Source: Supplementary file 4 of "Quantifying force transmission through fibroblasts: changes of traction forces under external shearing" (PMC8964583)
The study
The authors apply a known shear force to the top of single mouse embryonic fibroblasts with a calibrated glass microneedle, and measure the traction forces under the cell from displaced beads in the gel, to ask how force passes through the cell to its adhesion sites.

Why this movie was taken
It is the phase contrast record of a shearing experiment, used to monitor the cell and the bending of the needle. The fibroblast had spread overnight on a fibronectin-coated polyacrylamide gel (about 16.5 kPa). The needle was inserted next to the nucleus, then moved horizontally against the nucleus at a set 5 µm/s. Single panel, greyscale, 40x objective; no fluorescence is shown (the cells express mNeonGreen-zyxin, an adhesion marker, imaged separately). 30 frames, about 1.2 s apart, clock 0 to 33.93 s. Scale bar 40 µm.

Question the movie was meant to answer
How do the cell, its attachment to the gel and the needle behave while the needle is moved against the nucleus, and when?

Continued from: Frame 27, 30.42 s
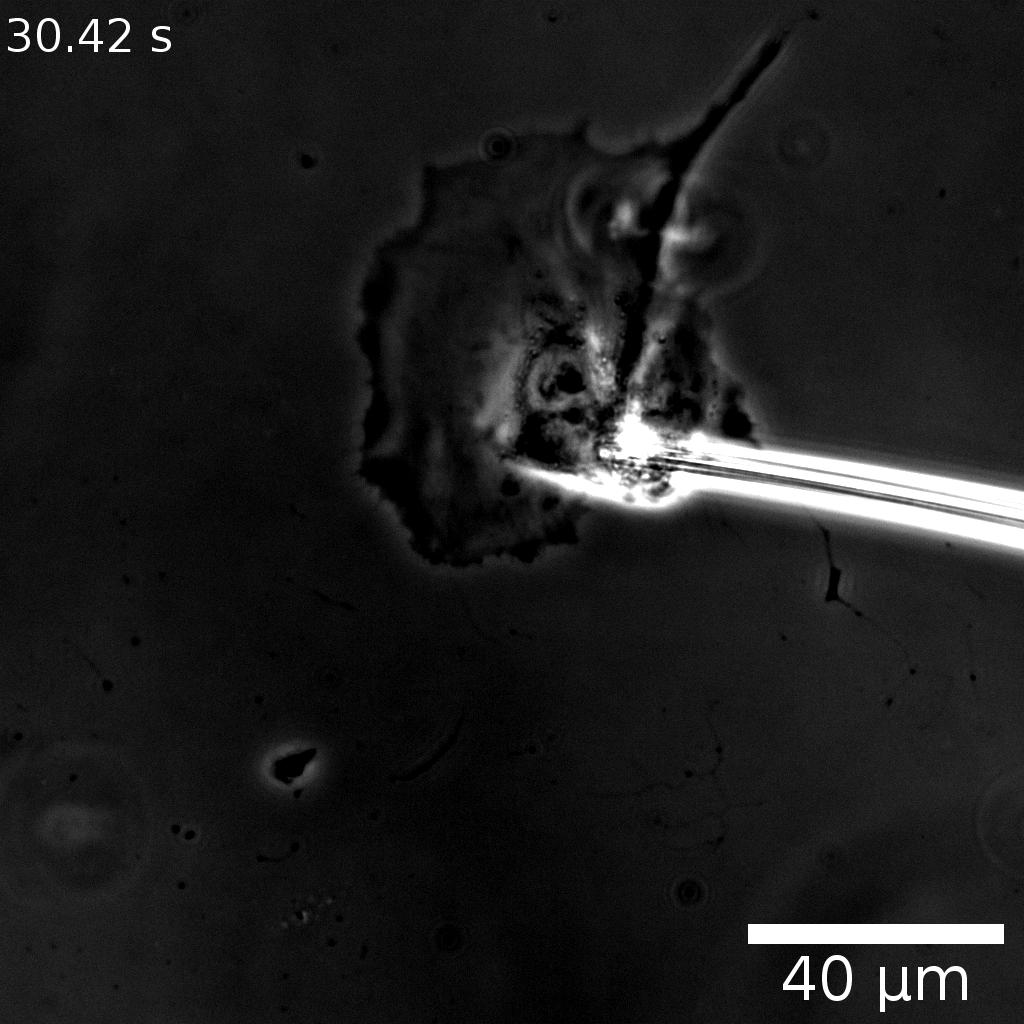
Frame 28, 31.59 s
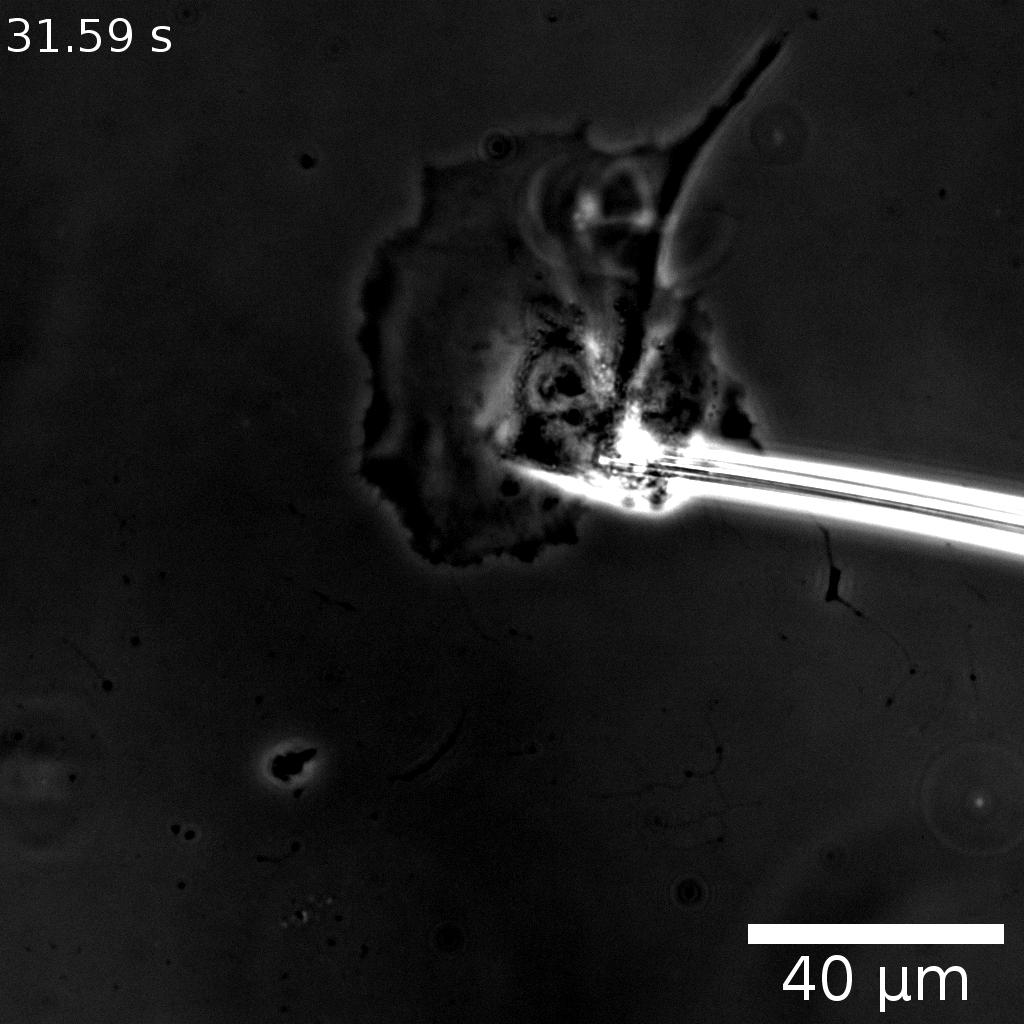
The cell goes on creeping under the stored load, with no sign of a sudden break yet. The tip advances about 1 µm and the outer shaft about 0.8 µm, so the needle unbends slightly and the stored force is roughly held, no longer increased.

The cytoplasm ahead of the tip takes up much of the movement: its granules shift 1 to 2 µm and the steep edge bulges by almost 1 µm. Granules beside the process root advance by 0.8 to 0.9 µm, almost the full step of the tip, so the process side is still dragged along nearly as a unit. The nucleoli move less, by 0.2 to 0.4 µm, which fits continued slip or shear around the nucleus, though they are no longer stationary.

Tension clearly reaches the thick process. A notch partway along it shifts about 0.5 µm toward the cell body in this single step. Its tapered end now lies about 1 µm from its starting position, and the dark spot just beyond has crept by a similar amount, so the two still move together and the fine link between them has probably not parted. The adhesions there are straining the gel or slipping slowly. The far lamella margin and trailing strand hold.

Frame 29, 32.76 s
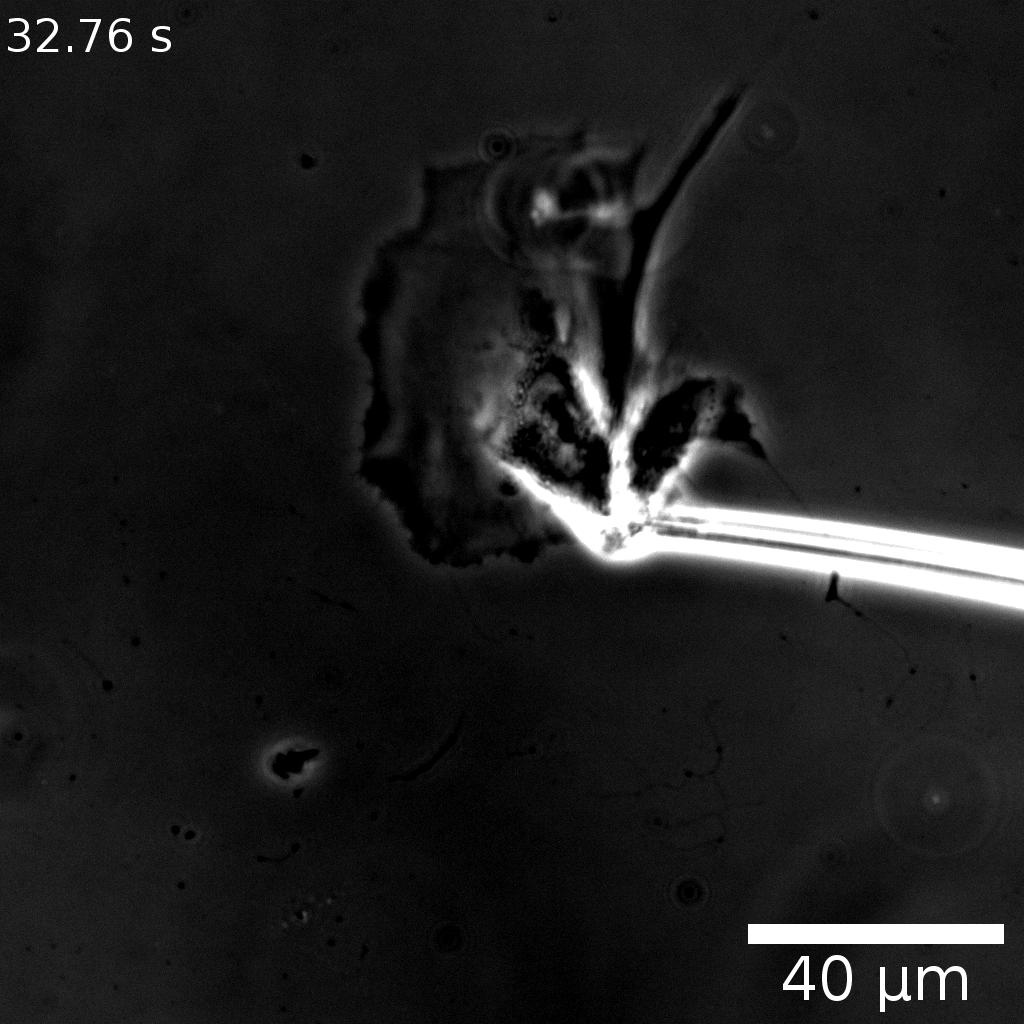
The cell's anchorage on the process side has now failed, and the needle surges forward. The far end of the thick process pulls about 10 to 11 µm off its site, its side peels from the lamella, and the neighbouring cell edge is swept 10 µm or more toward the tip. Integrin–fibronectin bonds there probably broke in succession, each loss overloading the rest. The slow creep of the process end before this was probably the precursor.

The tip jumps roughly 10 to 12 µm and the outer shaft 8 to 9 µm, far above their earlier pace of under 1 µm/s. The tip outruns the shaft, as expected if stored bending is released once the cell lets go.

The cell body still clings to the tip: process, granular cytoplasm and nuclear region are drawn into taut wedges converging there, so the needle has not simply slid free, as my slip reading might suggest. The far lamella margin has still moved no more than about 0.1 µm. The corner beside the shaft also holds, now seen still joined to the trailing strand.

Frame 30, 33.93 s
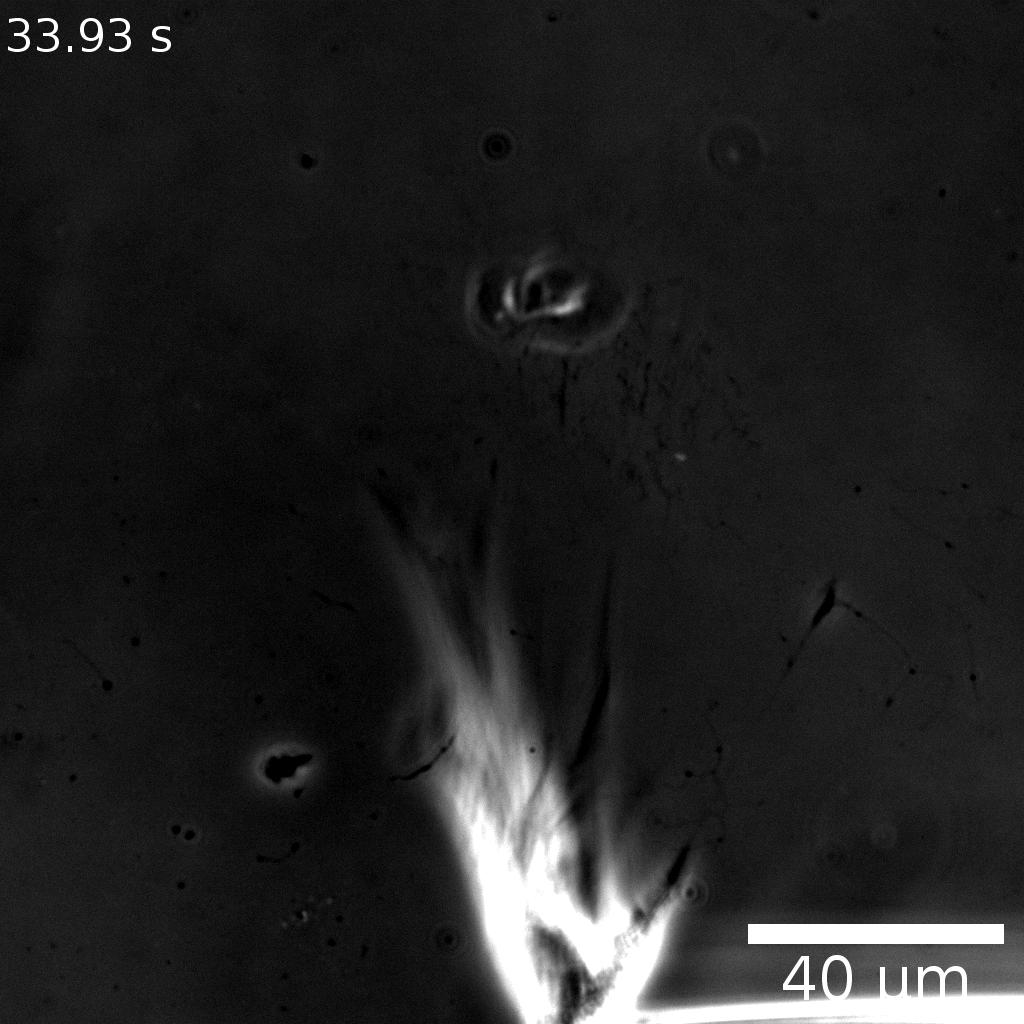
The cell's anchorage to the gel has now failed almost everywhere, and the needle carries the cell away. The tip moves roughly 75 to 80 µm in 1.2 s, beyond the field. At 5 µm/s the drive could supply only about 6 µm of this, so it must be mostly stored bending. The shaft has lost its backward tilt and regained the shape it had at the start, about 118 µm farther on. That distance is what the set speed would give in about 24 s, which fits a drive that stopped near 24.6 s, when the shaft slowed, and a load that is now almost fully released.

The body, process and lamella stream behind the tip as a blurred fan, probably lifted off the gel. One strand still ends near the lamella's former corner, possibly a last attachment. Fine streaks aligned with the pull remain where the body and process root lay, probably torn membrane and adhesion remnants. The swelling on the trailing strand also stays, drawn out toward the departed cell.

Needle slip, which I had favoured as the weak link, was therefore only partial: the cell–needle contact outlasted most adhesions. Whether integrin bonds or membrane and cytoskeleton broke cannot be told here.

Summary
The fibroblast works as a tensioned network: adhesions grip the fibronectin gel, and the cytoskeleton links them to the nucleus, so a push on the nucleus should spread toward the gel. From 0 to about 12 s the nucleus is squeezed, its nearest nucleolus moving most, and cytoplasm piles up ahead. By 31.59 s the tip has moved about 28 µm and the outer visible shaft about 40 µm, so the cell resists and bends the needle. From about 16 to 26 s the nucleoli nearly stop following, probably because the tip slides past or over the nucleus. Near 24.6 s the shaft abruptly halves its speed, so the drive has probably stopped, and the cell then creeps under stored load. In this phase cytoplasm at the process root moves almost as far as the tip, the nucleoli follow slightly again, and the process end creeps to about 1 µm from its start, while the far lamella margin stays within about 0.1 µm. At 32.76 s the process lets go. By 33.93 s nearly the whole cell is pulled away as the needle unbends.

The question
The movie answers partly. It shows the order of events clearly: nuclear and cytoplasmic deformation with growing needle bending (0 to about 24.6 s), creep at roughly steady bending (to 31.59 s), process detachment (32.76 s) and near-complete detachment (33.93 s). Visible detachment was therefore late and abrupt, though small creep at the process end came first, and contact with the needle outlasted most adhesions. Partial slip at the nucleus is only inferred, since its envelope is not resolved. The needle base is out of view, but at the end the shaft regains its starting shape about 118 µm farther on. If that is its unloaded shape and the base had stopped, the tip was deflected by roughly 90 µm just before failure. Force still needs the needle's stiffness. Without beads or zyxin, the movie cannot show where force reached the gel, whether the early creep was gel strain or adhesion slip, or which molecular link broke.

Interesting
The process fails before the far lamella, and the rest follows within about 1.2 s. From about 24 s its root moves nearly with the tip and its end creeps, so load probably concentrates on it, and its loss overloads the remaining adhesions. The order is clear, the cause moderately likely. Faster imaging of zyxin and beads, or cutting the process by laser first, would test it.

A dark body, probably a nucleolus, emerges behind the tip by 21.06 s and stays nearly in place until about 26 s while nearby cytoplasm moves on, then follows by about 1.6 µm before 31.59 s. The nucleus may be anchored separately, or the tip may simply ride over it. I am moderately sure of the partial decoupling, not of its cause. Labelled lamin with side-view imaging, and LINC disruption, would help.

Fine streaks aligned with the pull remain at 33.93 s where the body and process root lay. They may be membrane and adhesion remnants, which would mean that some cell material broke before its bond to the gel. Their presence is clear, their identity a guess. Membrane dye, zyxin signal and integrin staining would distinguish these.

